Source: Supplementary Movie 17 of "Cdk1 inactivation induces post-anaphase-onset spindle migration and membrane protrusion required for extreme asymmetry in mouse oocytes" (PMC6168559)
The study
The authors film living mouse oocytes in meiosis I at high time resolution to ask how spindle behaviour, changes in the oocyte surface and the cell-cycle kinase Cdk1 are related around the time of polar body formation.

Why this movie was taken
It belongs to a set testing the role of the spindle. Oocytes were treated with nocodazole (10 µM, 20 min), which depolymerises the spindle, at 6 h after germinal vesicle breakdown (GVBD), when most spindles were near the cortex. Here the nocodazole was washed out to let microtubules regrow, and the Cdk1 inhibitor flavopiridol (5 µM) was added. The exact drug times relative to the first frame are not certain. Single panel, one oocyte: brightfield merged with maximum projections of red (H2B-RFP, chromosomes) and green (SiR-Tubulin, microtubules/spindle). Confocal stacks every 5 min; the printed clock is hours:minutes after GVBD, 06:00 to 07:45. No scale is stated for the movie file.

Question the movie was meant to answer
After nocodazole washout and Cdk1 inhibition, what happens to the microtubules, the chromosomes and the oocyte outline?

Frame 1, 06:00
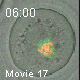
This is a mouse oocyte in meiosis I, a large cell preparing to divide very unequally. Normally, microtubules nucleated around the chromosomes and by acentriolar organising centres build a barrel-shaped spindle, which actin carries to the cortex. Once all the chromosomes are attached, APC/C destroys cyclin B and securin. Cdk1 activity falls, homologues separate, and the cortex beside the spindle bulges and pinches off a polar body. Here nocodazole has dismantled the spindle, which would be expected to sustain checkpoint signalling and keep Cdk1 active. Washout lets tubulin repolymerise, while flavopiridol forces Cdk1 activity down, so the experiment asks what regrowing microtubules and the cell surface do once that kinase is inhibited.

At 06:00 the oocyte has no organised spindle. H2B-RFP marks condensed chromosomes in an irregular, loosely scattered cluster rather than a metaphase plate, and SiR-Tubulin shows only weak, patchy polymer around them, with no poles or bipolar axis. These patches could be remnants that survived nocodazole or the first regrowth near chromatin; one frame cannot tell. The chromosomes lie off-centre but apparently short of the cortex, although the projection hides their depth. The oocyte outline is smooth and nearly circular, with no bulge or furrow, so the surface shows no sign of polar body formation yet.

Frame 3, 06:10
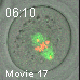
The oocyte is rebuilding a bipolar spindle within minutes. SiR-Tubulin polymer brightens and lengthens into two broad masses on opposite sides of the chromosomes, already polarised at 06:05 and further apart by 06:10. This makes early regrowth the likelier reading of the initial patches, although surviving remnants could have seeded it. Chromatin-driven (Ran-GTP) nucleation and acentriolar organising centres probably supply the microtubules, with kinesin-5 sliding them apart, as known from other oocyte work. Such fast assembly suggests that spindle-building activity persists, or that flavopiridol has not yet taken full effect.

The spindle is also rearranging the chromosomes. Most H2B-RFP bodies gather into a ragged band across the new axis, while one small body lies within each microtubule mass, one close to the pole. These may be unaligned chromosomes or early-separated homologues; the band shows no wholesale anaphase. The oocyte surface remains smooth, without a bulge or furrow.

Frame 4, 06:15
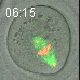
The oocyte surface has lost its symmetry: the cortex facing the leading spindle pole swells outward while the neighbouring flank flattens. The opposite side stays in place, so this is a local deformation and not drift of the whole cell, and it lengthens the oocyte along the spindle axis by nearly a tenth. Two causes are possible. In normal meiosis I, a spindle migrating into the membrane induces the protrusion (PMC7341875); alternatively, rising actomyosin contractility as Cdk1 falls could press cytoplasm into softer cortex near the spindle. A gap of about a tenth of the oocyte's diameter still separates the labelled pole from the cortex, so direct contact of the pole is not shown. No furrow has formed.

The spindle advances toward this bulge, lengthens and gains nearly half as much SiR-Tubulin again, most of all in its leading half, so microtubules are still being added as it moves. Its leading pole moves furthest, the chromosome band follows less, and the trailing chromosome body barely moves, so the two outlying bodies now lie clearly further apart. Antiparallel sliding plus actin-driven or cytoplasmic transport could produce this. The main H2B-RFP band becomes more compact but does not split, so spindle elongation and surface deformation are starting without visible wholesale separation of homologues.

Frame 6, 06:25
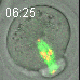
The oocyte is now pushing out a polar-body-like protrusion around the leading spindle pole. The bulge grows with shallow shoulders by 06:20, then becomes sharply necked by 06:25 as the cortex indents on both flanks. Outward growth slows as the neck forms, probably because falling Cdk1 activity permits RhoA-driven actomyosin constriction, as known from other dividing cells. The advancing spindle may supply the outward push, but the protrusion is much wider than the spindle end inside it, so pressure or local cortical change probably contributes too. The protruding cytoplasm is pale and lacks visible granules, consistent with an actin-rich cortical domain that excludes organelles.

The spindle goes on gaining polymer, by about half since 06:15, while its length barely changes after 06:20, so microtubules are being added or bundled within a spindle that has nearly stopped elongating. Its leading end enters the protrusion and begins to widen there. The trailing chromosome body hardly moves while the leading one is carried outward. The main H2B-RFP mass bends into a V and loosens, but remains in the oocyte body, with no two sets moving poleward. Surface remodelling is thus outpacing chromosome segregation, perhaps because homologues remain held together; the open neck does not yet show completed cytokinesis.

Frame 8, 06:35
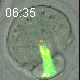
The chromosomes are now being dispersed along the spindle in an anaphase-like but disorderly way. The V-shaped H2B-RFP mass breaks up by 06:30. By 06:35 one elongated streak lies closer to the trailing pole, while smaller bodies are strung through the neck into the protrusion. Cdk1 inhibition could relieve one brake on separase, but in mouse oocytes either securin or cyclin B1-Cdk1 is enough to hold it back (PMC12017502), so homologues would separate only if securin has already fallen. Unseparated bivalents dragged along the spindle and through the tightening neck would look similar. Chromosome dispersal is therefore lagging behind surface change, and true homologue separation is not shown.

The spindle's leading end reaches the outer cortex of the protrusion and splays there. Its trailing half thins and its inner tip loses SiR-Tubulin, leaving the trailing chromosome just beyond the bright polymer, so minus-end support there is probably weakening.

The cortex keeps contracting: the protrusion enlarges and the furrow deepens on both flanks, with the spindle still bridging it. By 06:35 neighbouring cortex also buckles and bulges, suggesting contractility not confined to one site.

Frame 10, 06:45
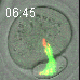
The oocyte is now separating its chromosomes into two groups while the furrow tightens on the spindle between them. H2B-RFP bodies still dot the neck at 06:40, but by 06:45 it is nearly clear: one group forms two uneven strands toward the inner pole, the other collects near the protrusion's outer cortex. This strengthens the anaphase-like reading, although whole bivalents cannot be excluded without chromosome counts. The formerly isolated inner chromosome is joined by others beyond the bright SiR-Tubulin, so they have probably reached, or outlasted, a shrinking pole.

The spindle becomes hourglass-shaped, its waist narrowing with the furrow and staying rich in polymer. Antiparallel microtubules there probably form a central spindle that, as in other cells, recruits RhoA activators. The outer end fans sideways beneath the protrusion's cortex.

The oocyte's buckled flanks smooth and round up, so the wider cortical distortion was transient and contraction now appears focused at the neck. Microtubules still bridge it; cytokinesis is incomplete.

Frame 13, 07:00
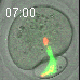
The oocyte is finishing chromosome segregation and moving into a telophase-like state. The inner strands draw up to the outermost chromosome, joining by 06:50 and forming one compact H2B-RFP mass by 06:55, which then barely moves. One thin chromatin strand lags behind: at 06:50 it trails from the mass almost to the furrow, and by 07:00 it has dimmed and shortened to a faint thread. It could be a lagging chromosome or a stretched arm; it does not visibly cross the neck. Poleward transport has otherwise largely ended. The chromosomes in the protrusion stay strung out as an irregular band near its outer cortex, so the two sets behave differently.

The inner half-spindle thins and its tip withdraws, leaving only weak SiR-Tubulin beside the inner mass by 07:00. Low Cdk1 activity probably favours loss of pole and kinetochore microtubules there, while antiparallel bundles in the central spindle persist, as known from other cells. The outer half remains broad, perhaps because it is confined beneath the protrusion's cortex.

Furrow progress has slowed: the oocyte outline is nearly steady, and the polymer-rich waist, after narrowing slightly further by 06:55, holds its width across the neck. The bundled microtubules may be resisting further closure, and abscission is not evident.

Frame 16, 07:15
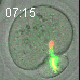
The oocyte is collapsing its elongated spindle, bringing both chromosome sets back toward the neck; the empty stretch between them shrinks to about half. The inner H2B-RFP mass, nearly stationary before, moves steadily toward the furrow as the inner half-spindle shortens and loses SiR-Tubulin. The mass also closes on the faint thread below it, which becomes a streak by 07:10 and joins it as a tail by 07:15, supporting a lagging chromosome or stretched arm. Loss of microtubules with the mass still tethered to the central bundle could explain this return, though cytoplasmic flow or tilting in the projection could contribute.

In the protrusion, the spindle half swings off the outer cortex and compacts, turning its chromosome band from oblique to nearly in line with the neck. A dark granule beside it barely shifts through 07:10, so whole-protrusion rotation alone is unlikely; probably cortical attachment is weakening.

The border between oocyte and polar body also changes. The broad dark furrow seen at 07:00 gives way by 07:15 to two thin surfaces, separated by a pale cleft, that arch together across the neck region. The facing membranes have probably become closely apposed, although a change of tilt or focus could also reveal the cleft. A narrow SiR-Tubulin bridge still crosses there at much the same width, so the two chromosome sets are apart but separation of the cytoplasm is not shown.

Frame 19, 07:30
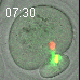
The oocyte is compacting both chromosome sets beside a persistent midzone, a telophase-like state without visible abscission. In the polar body, the H2B-RFP band shortens steadily into a stout rod by 07:30. Its outer end withdraws from the cortex while its inner end stays near the neck, so chromosomes are probably being gathered as the outer half-spindle shortens, although tilting would also foreshorten the band. The SiR-Tubulin there loses its outer tip and spreads sideways under the neck, with faint polymer beyond. The total signal stops falling at 07:25 and edges up by 07:30, so the half-spindle appears to be reorganising and not simply coming apart.

The inner chromosomes absorb their tail into one rounded mass, consistent with a laggard rejoining, and edge only slightly closer to the furrow. Little SiR-Tubulin surrounds them, so no metaphase II spindle is forming yet, as might be expected with Cdk1 inhibited. Neither set visibly decondenses.

The polar body becomes more clearly outlined and flattens along the oocyte, but microtubules still cross the neck, leaving cytoplasmic separation unproven.

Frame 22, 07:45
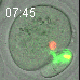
The polar body is gaining microtubules on the side of the neck and one lateral cortex, while the oocyte's own chromosomes remain almost bare of them. SiR-Tubulin signal rises steadily, by about three-quarters since 07:30, as polymer expands from a patch by the neck to a dense array touching the lateral cortex by 07:40. The polar body's opposite lobe stays nearly free of bright polymer, so the array is one-sided. Low Cdk1 activity probably favours longer, more stable microtubules, although why they accumulate in the polar body is unclear; partly isolated cytoplasm is one possibility.

This array apparently carries the polar body's chromosomes away from the neck. They reach the lateral cortex by 07:40, then mainly pivot there, so microtubule pushing or cortical dynein could be acting. The flank beside them bulges while the adjacent oocyte cortex flattens.

The oocyte's set stays in place, rounds up, swells slightly and shows small gaps, perhaps early chromatin loosening, but no nucleus is evident. A narrow microtubule bridge persists, so abscission remains undemonstrated.

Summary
A mouse oocyte divides unequally by coupling its spindle, which separates chromosomes, to a cortex that bulges and constricts beside it; falling Cdk1 activity normally releases both. At 06:00 the oocyte had scattered chromosomes, weak microtubule patches and a smooth outline. By 06:10 SiR-Tubulin showed two opposed masses with most chromosomes in a ragged band between them. At 06:15 the cortex facing the leading pole swelled while the main chromosome band was still whole and a gap still separated pole from cortex; by 06:25 the protrusion was necked. Chromosomes dispersed along the spindle from 06:30 to 06:35 and formed two groups by 06:45, with one strand lagging, as the furrow tightened on a polymer-rich waist. Poleward movement had largely ended by 07:00. The spindle then shortened, bringing both groups toward the neck by 07:15, when two thin apposed surfaces replaced the broad furrow. From 07:30 to 07:45 microtubules expanded across one side of the polar body and its chromosomes moved to the lateral cortex, while the oocyte's set stayed nearly bare. Cdk1 inhibition probably permitted spindle advance and cortical contraction together, but neither kinase activity nor actomyosin was imaged.

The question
Microtubules regrow into a bipolar spindle (06:05–06:15), then remodel into a narrow midzone (06:45) and a dense, one-sided polar-body array (07:45). Chromosomes gather only roughly, then move into two groups (06:30–06:45). The outline bulges beside the leading pole (06:15), necks (06:25) and produces a large polar-body-like compartment, still linked by microtubules at 07:45.

The movie answers this clearly as description, but only partly as cause. Companion movies help. In Movie 16, an oocyte with no detectable spindle stays round for hours while its chromosomes clump into a nucleus-like ball, which supports a need for microtubules, although I could not confirm its exact treatment. In Movie 9, flavopiridol given to an oocyte with an intact spindle produces a protrusion with two clean chromosome sets by 06:10, so here it is orderly segregation that lags. These are single oocytes, not matched replicates; flavopiridol also inhibits other CDKs, and drug timing is uncertain. Homologue separation remains unproven, because in Movie 10 flavopiridol before anaphase also drags chromatin through the neck into two masses. Completed cytokinesis is unproven too.

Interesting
1. The polar body's microtubules expand while the oocyte's chromosomes remain nearly bare (07:30–07:45). Movies 10 and 15 show a similar asymmetry in oocytes that began with intact spindles, so regrowth after nocodazole is not required. The two compartments may differ in tubulin regulators, or inherited midzone microtubules may seed growth; the cause is a guess. Imaging EB3 would reveal new growth, and photobleaching or an injected dye would test cytoplasmic exchange.

2. Two small chromosome bodies occupy opposite spindle halves before the main band divides (06:10–06:15). They could be early-separated homologues or misplaced bivalents. Their position is clear, their identity unknown. Kinetochore labelling with chromosome counts, and a separase sensor, would distinguish these.

3. The oocyte's chromosomes return toward the neck after segregating (07:00–07:15), as their half-spindle fades. A shrinking, still-tethered spindle could pull them, or cytoplasmic flow could carry them. I am fairly confident of the movement, less of its mechanism, because projections hide tilt. Three-dimensional tracking, laser cutting of the bridge and flow measurements would test this.

